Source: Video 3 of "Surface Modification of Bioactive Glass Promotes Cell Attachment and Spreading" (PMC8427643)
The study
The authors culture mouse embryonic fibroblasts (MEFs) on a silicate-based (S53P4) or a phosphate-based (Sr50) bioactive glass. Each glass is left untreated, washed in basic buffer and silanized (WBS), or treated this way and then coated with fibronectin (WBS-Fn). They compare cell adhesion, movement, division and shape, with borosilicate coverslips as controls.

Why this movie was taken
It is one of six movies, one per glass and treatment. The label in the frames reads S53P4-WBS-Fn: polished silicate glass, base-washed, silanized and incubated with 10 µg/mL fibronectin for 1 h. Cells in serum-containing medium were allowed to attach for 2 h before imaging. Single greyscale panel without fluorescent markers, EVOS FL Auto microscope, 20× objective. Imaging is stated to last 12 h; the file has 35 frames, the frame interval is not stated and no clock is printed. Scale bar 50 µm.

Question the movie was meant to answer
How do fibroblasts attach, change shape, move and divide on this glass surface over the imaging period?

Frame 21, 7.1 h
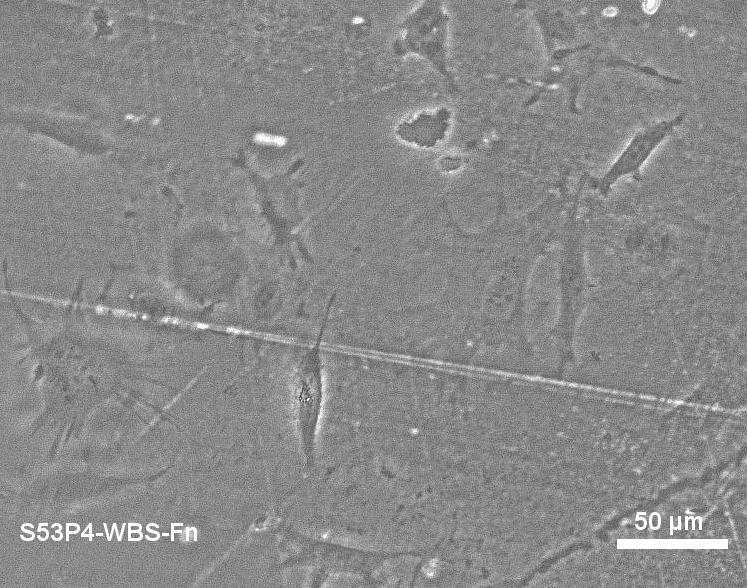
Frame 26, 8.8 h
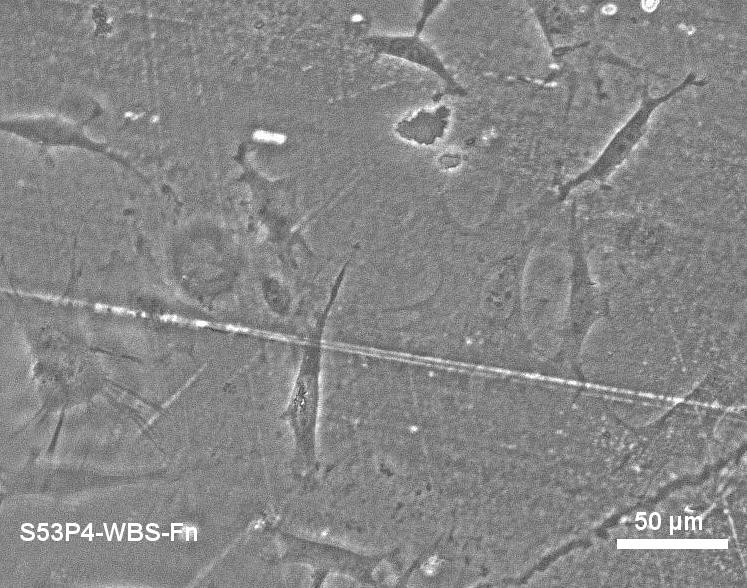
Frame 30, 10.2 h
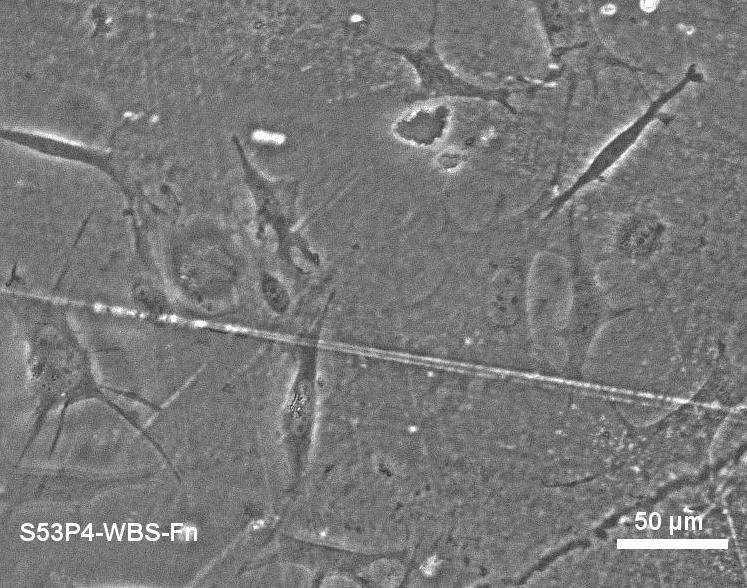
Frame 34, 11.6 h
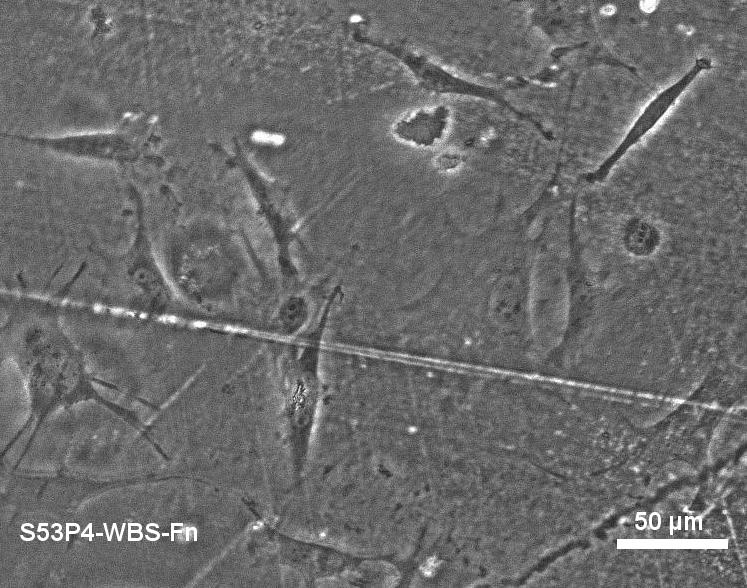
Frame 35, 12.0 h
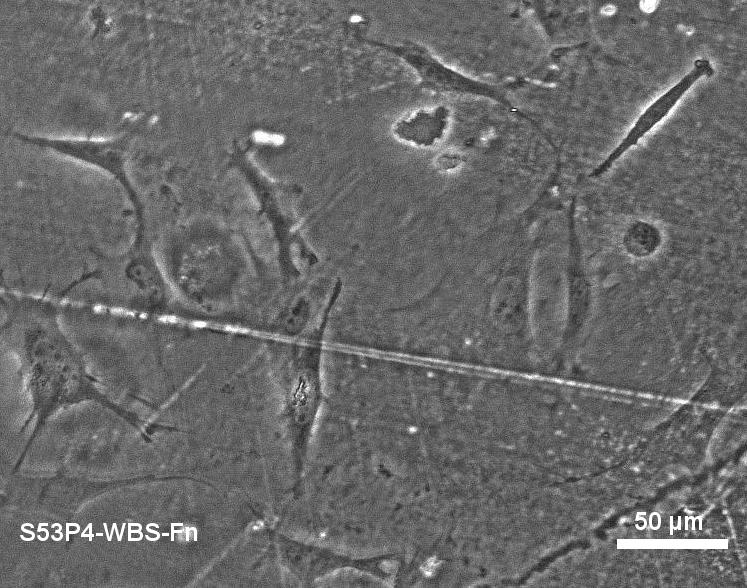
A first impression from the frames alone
Spindle recoil may be the rupture of a cell-cell contact rather than failure of glass adhesion alone. From about 7.1 h the near end of the upper-right spindle lies at or beside the upper tip of the tapered cell, and it stays there while the spindle lengthens to about 95 µm. Between 10.6 and 10.9 h that end springs back while the far end holds, and small dark fragments or fibres remain near the old contact. The far tip then advances by roughly 10 µm relative to fixed debris. The notes explain the recoil by substrate adhesions failing. A tensioned contact that breaks and frees the opposite front, as in contact inhibition of locomotion, fits the position of the break better. Overlap without a junction would look the same.

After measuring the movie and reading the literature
A stretched cell's end snaps back, probably ordinarily
In one long thin fibroblast an end let go and sprang back by 30 to 45 µm; because that end had already grown past its neighbour's tip, and one cell in another movie did the same with no neighbour visibly touching its tail, a broken cell-cell bond is not needed to explain it, though it is not ruled out.

This is one event in one cell, and the tests that would decide its cause (junction and adhesion labels, frames at 1 min or less) cannot be run on these movies.

A spindle-shaped fibroblast stretches to just over 90 µm and then loses its lower-left end within one interval. With drift removed, that end moves 33 µm from its thick part, or 44 µm from its thinnest visible extension, while the opposite end stays attached. The recoil is real.

The contact story fits less well. The first reader placed the end at or beside the tapered cell's tip from 7.1 h until the break. Enlarged, registered frames show a gap of several µm until about 8.1-8.5 h; the end then crosses the tapered cell's thin process and reaches about 13 µm beyond it by frame 28 and 16 µm by frame 30. At frame 31 the thick part is about 8 µm beyond, with a thin fork reaching 19 µm. So a bond between two tips was not what held the extreme end.

Tests of a broken, tensioned contact gave mixed results. Against it: the tapered process does not visibly spring back, though this is a weak test in a translucent cell on textured glass at 21 min sampling; and the retracted end regrows 14.5 µm towards the old contact by the next frame. For it: a dark stub stays at the crossing, and the far tip, nearly still for five intervals, steps 3-5 µm at the recoil. That is less than the 10 µm reported, and a 5.5 µm step at frames 25-26 came without recoil. The bright rod was present before the break and does not mark it.

On untreated Sr50 glass one spindle, with no cell visibly touching its tail, retracts that tail about 40 µm between frames 23 and 24. Its front steps about 7 µm, against 1-8 µm in neighbouring intervals. The glass differs, the tail lay across debris and a rounded cell was a few µm away, so this is not a matched control. It suggests that contact is not required. Retractions are visible by eye in two further movies, making three of five.

The best explanation is ordinary abrupt tail retraction, already described as typical of fibroblasts. What is seen is the recoil, the crossing and the residues; that the anchor was glass is inferred. Paxillin at protrusion tips in fixed cells makes it plausible, but attachment to a neighbour keeps about a one-in-five chance. Contact-tension release is itself an old proposal, shown in hemocytes. The source text and figures opened do not discuss the event. Interest is low.

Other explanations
1. Tensioned contact with the tapered cell ruptures and frees the opposite front (the reader's reading), about 12%. For: crossing and stub at the break region; far-tip step coincides with the recoil. Against: the end went past that tip; no partner recoil seen (weak null); a similar far-tip step at frames 25-26 without recoil; the end regrows towards the contact. A partner recoil that recovered within 21 min would be missed.
2. The end was held by overlap adhesion to the flat neighbour, about 10%. It fits the place; nothing visible separates it from adhesion to glass.
3. Contact inhibition of locomotion without a tensioned junction, about 5%. Against: about 2 h of overlap with continued extension, then re-extension the same way.
4. Artefact: excluded for the recoil, since registered debris is fixed. Brightness falls and contrast rises late, which darkens cells and helps thresholds but cannot move an end 33-44 µm. Something else: about 3%.

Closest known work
Nearest opened: PMC10881163 states that fibroblasts show irregular, abrupt retractions of a narrow trailing edge, often seemingly passive through release of adhesions. Same: abrupt retraction of a narrow end. Differs: its own data are mainly on keratinocytes. Left as new: nothing beyond one more example on bioactive glass.
PMC4398973 (opened): in hemocytes an intercellular actin clutch builds tension and its release gives synchronous recoil of both partners, within about 20 s. Differs: no partner recoil seen here, and sampling cannot resolve it.
PMC4509518 (opened): review recording Abercrombie's proposal that loss of adhesion between fibroblasts under tension causes sudden contraction; this is already the reader's hypothesis.
PMC5161303 (abstract only): lists walking past as a collision outcome.
PMC5988567 (abstract only): N-cadherin-dependent loss of matrix adhesions at contacts in neural crest; not tested here.

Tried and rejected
Phase correlation on the tapered cell gave 0.0-0.2 px for the upper part, rejected because static glass texture dominates. Template tracking with an implanted whole-window shift kept only as a weak null, because the shift moved the texture too. The mask centroid was rejected as a front measure because retraction itself moves it. Segmentation before frame 26 underestimates length at low contrast, so early lengths are not used. Drift in Sr50 gave exact zeros in one window, possibly label or fixed pattern, so debris was the reference. At the strictest threshold the Sr50 tail at frame 23 breaks (ends at y 227 instead of 312-315), so the 40 µm recoil rests on two of three thresholds plus the pictures. Sr50 re-extension after frame 24 is by eye. The lower-centre cell of the main movie (frames 4-5) was blurred and not used.

